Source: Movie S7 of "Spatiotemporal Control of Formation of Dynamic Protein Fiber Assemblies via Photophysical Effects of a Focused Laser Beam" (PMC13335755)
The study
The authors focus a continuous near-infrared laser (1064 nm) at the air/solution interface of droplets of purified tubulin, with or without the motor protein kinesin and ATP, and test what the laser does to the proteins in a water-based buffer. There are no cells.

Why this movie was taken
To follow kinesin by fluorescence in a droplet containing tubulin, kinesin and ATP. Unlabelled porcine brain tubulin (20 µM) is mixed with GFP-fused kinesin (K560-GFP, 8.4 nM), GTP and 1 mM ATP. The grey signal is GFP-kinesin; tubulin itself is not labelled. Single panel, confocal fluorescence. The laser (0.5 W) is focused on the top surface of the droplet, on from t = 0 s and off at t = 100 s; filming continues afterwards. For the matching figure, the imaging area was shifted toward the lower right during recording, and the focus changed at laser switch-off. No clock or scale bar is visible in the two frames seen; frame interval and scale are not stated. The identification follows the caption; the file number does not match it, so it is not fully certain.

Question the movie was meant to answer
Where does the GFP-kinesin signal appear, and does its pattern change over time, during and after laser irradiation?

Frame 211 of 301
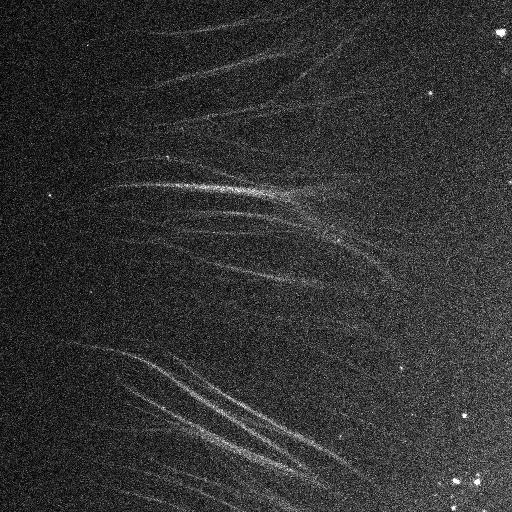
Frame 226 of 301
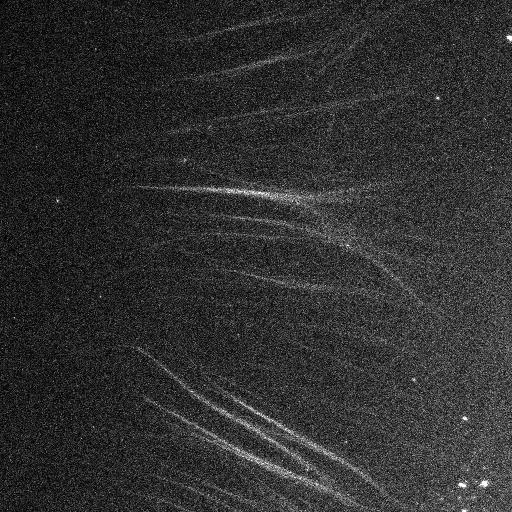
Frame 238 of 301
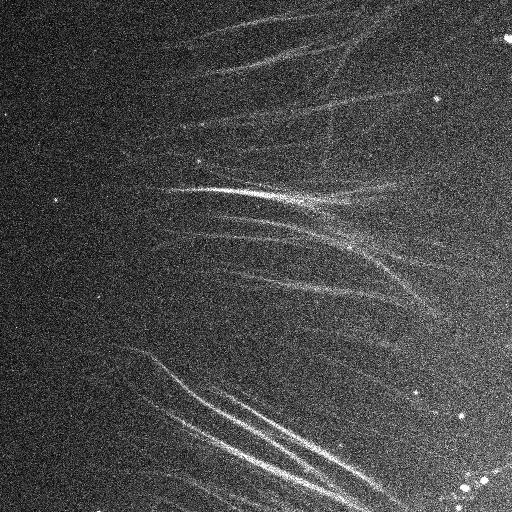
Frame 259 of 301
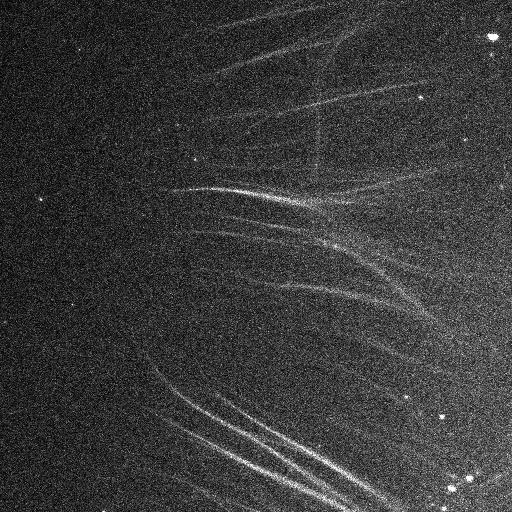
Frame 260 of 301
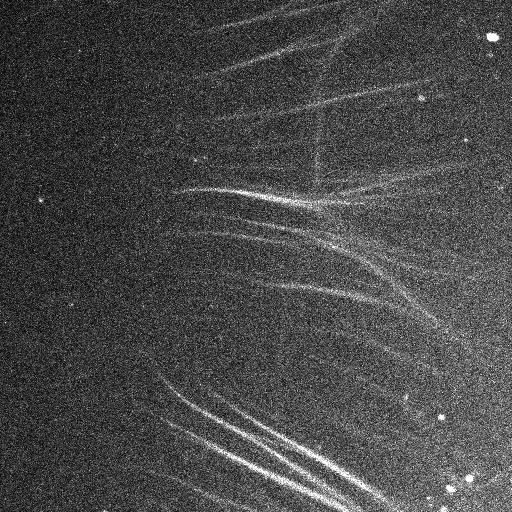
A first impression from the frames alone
Filaments appear to thread through a slower neck: gathered on the core side, splayed beyond it. Seen: measured roughly on the contact sheets against the persistent free speck on the core side, the bundle's inner end moves outward by about a quarter of the field width. The neck where it forks moves only about a tenth. The segment between inner end and neck therefore shortens while the fan beyond gains more and longer strands. Simple translation of the whole bundle would keep that segment constant. Inference: microtubules may be pulled through a collar-like site (crosslinks, a motor cluster or a crowded knot) that gathers them on one side and releases them on the other, like a moving zipper. Minus-end shortening or tilt of the inner end could shorten the segment but would not by itself fill the fan. The notes report inner and outer motion but not this difference in speed.

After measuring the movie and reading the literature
Fork mostly travels outward with its microtubule bundle
In the one laser-made kinesin and microtubule array filmed, the thick bundle's fork probably moves outward with the bundle after an early pause, and no filament was seen passing through a slow collar.

The deciding tests, tubulin speckles or a bleached stripe across the neck and z-stacks, cannot be run on this single-plane kinesin movie. What follows concerns one fork.

After laser-off, kinesin-decorated microtubule bundles move away from the former focus. The first reader saw the central bundle's inner end recede faster than its fork and proposed filaments threading through a slow collar.

Against two specks with constant separation, which removes drift and stage moves, the inner end moves about 1.1 px/frame and the fork 0.86±0.08 over frames 213-299: 0.17-0.18 versus 0.12 field widths, not a quarter versus a tenth. The gap is mostly early. In frames 211-238 the fork is nearly still (0.13±0.11); in 238-299 it moves 0.96±0.06 against 0.93-1.21 for the inner end, with the segment constant or still shrinking by 0.25 px/frame depending on the edge used. Synthetic movies with moving, slow or static necks were recovered. A second fork measure agrees at its two stricter levels and contradicts the pattern at its two looser ones, where the fork advances early and is slow or retreats late. The early pause and the later co-motion are therefore not definition-proof.

The few material markers do not show threading. The one core-side speck that could be followed, from frame 283, moves at nearly fork speed and does not approach it. The one upper-branch fan speck moves 0.56 px/frame, so the fork gains on it; each may ride a different strand. All 6 neighbouring strands have receding inner ends (0.5-1.8 px/frame), including the 4 that do not feed this fork, and strands shift lengthwise on nearly unchanged tracks. A transverse filament stays put while the fork passes it. The lower fan is largely fed by a neighbouring strand, so the neck may be partly a merging or projected crossing. Fan strands become longer and more numerous, while brightness also rises.

The best account, about 0.6, is a bundle sliding outward with its fork while strands merge and lengthen. The cause is not tested. The reason for the early pause (junction, focus, tail loss or fork definition) cannot be told. None of the 4 other movies opened gave a measurable fork.

The source paper already reports outward motion to 1500 s and longer, thicker bundles (Fig. 3; Fig. 4), without fork measurements. Motor-driven bundle expansion is known in simulation, and bleached stripes have separated sliding from extension in kinesin-14 bundles. Interest is low.

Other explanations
1. Threading through a lasting collar: about 0.08. For: slow neck early; longer, more numerous fan strands; residual late shortening by the 50% edge; slow late fork at 2 of 4 tightness levels. Against: late neck at bundle speed by ridge and 1-2 of 4 tightness levels; 0 of 1 usable core-side specks passes the neck; the fan speck is slower than the neck. The transverse filament stays at x about 325-330 while the neck goes from 296 to 357, so that filament is not the collar.
2. Inner-tail loss, tilt or depolymerisation shortening the segment early: about 0.4 as contributor. For: faint tail; stage and brightness changes at 210-211, about 227 and 238. Against: 6 of 6 neighbours' inner ends recede too, and the recession continues through these changes.
3. Projected crossing or merging of strands: about 0.5 as contributor. For: the lower fan is fed largely by a separate inner strand; specks move at 0.20, 0.56 and 0.88 px/frame; fork position depends on definition. Against: no z-stack, so not shown.
4. Telescoping bundle: about 0.3. For: differing speck speeds. Against: the body profile shifts almost as a unit, 4-5 px per 5 frames, 3 at the end.

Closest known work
Nearest: PMC13335755 (source, opened): same movie; outward motion, lengthening and thickening reported. What is left as new is only the fork's position over time: one early slow phase, dependent on how the fork is defined.
PMC4639704 (opened, selected passages): simulations in which unipolar motors such as kinesin-1 drive bundle expansion; 1D, no fork.
PMC11268426 (opened, selected passages): kinesin-14 bundles; bleached stripes separate sliding from extension, the test needed here; no radial array or fork.
PMC9835929, PMC9730755 (search abstracts only, not opened): extensile or bending motor-microtubule bundles.

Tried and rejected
Camera coordinates: rejected because of drift and stage jumps. Reader mixing camera and speck frames: neck moves 0.08 (camera) or 0.12 (speck) of the field, so not proven. Frames 185-209: 50% edges go 85->157 (inner) and 263->284 (outer) by frame 213, i.e. the inner end also gains on the outer edge before the window; this goes against simple translation but crosses a stage move and brightness change. First-width-crossing neck fell too near the brightest point. Core-speck tracking before frame 283 jumped to noise. Outer ends of several neighbours hit corridor limits; the upper120 inner edge is noisy and trioC frame 197 is a failed trace. Tightness levels 0.45 and 0.50 contradict the ridge and are reported, not discarded.

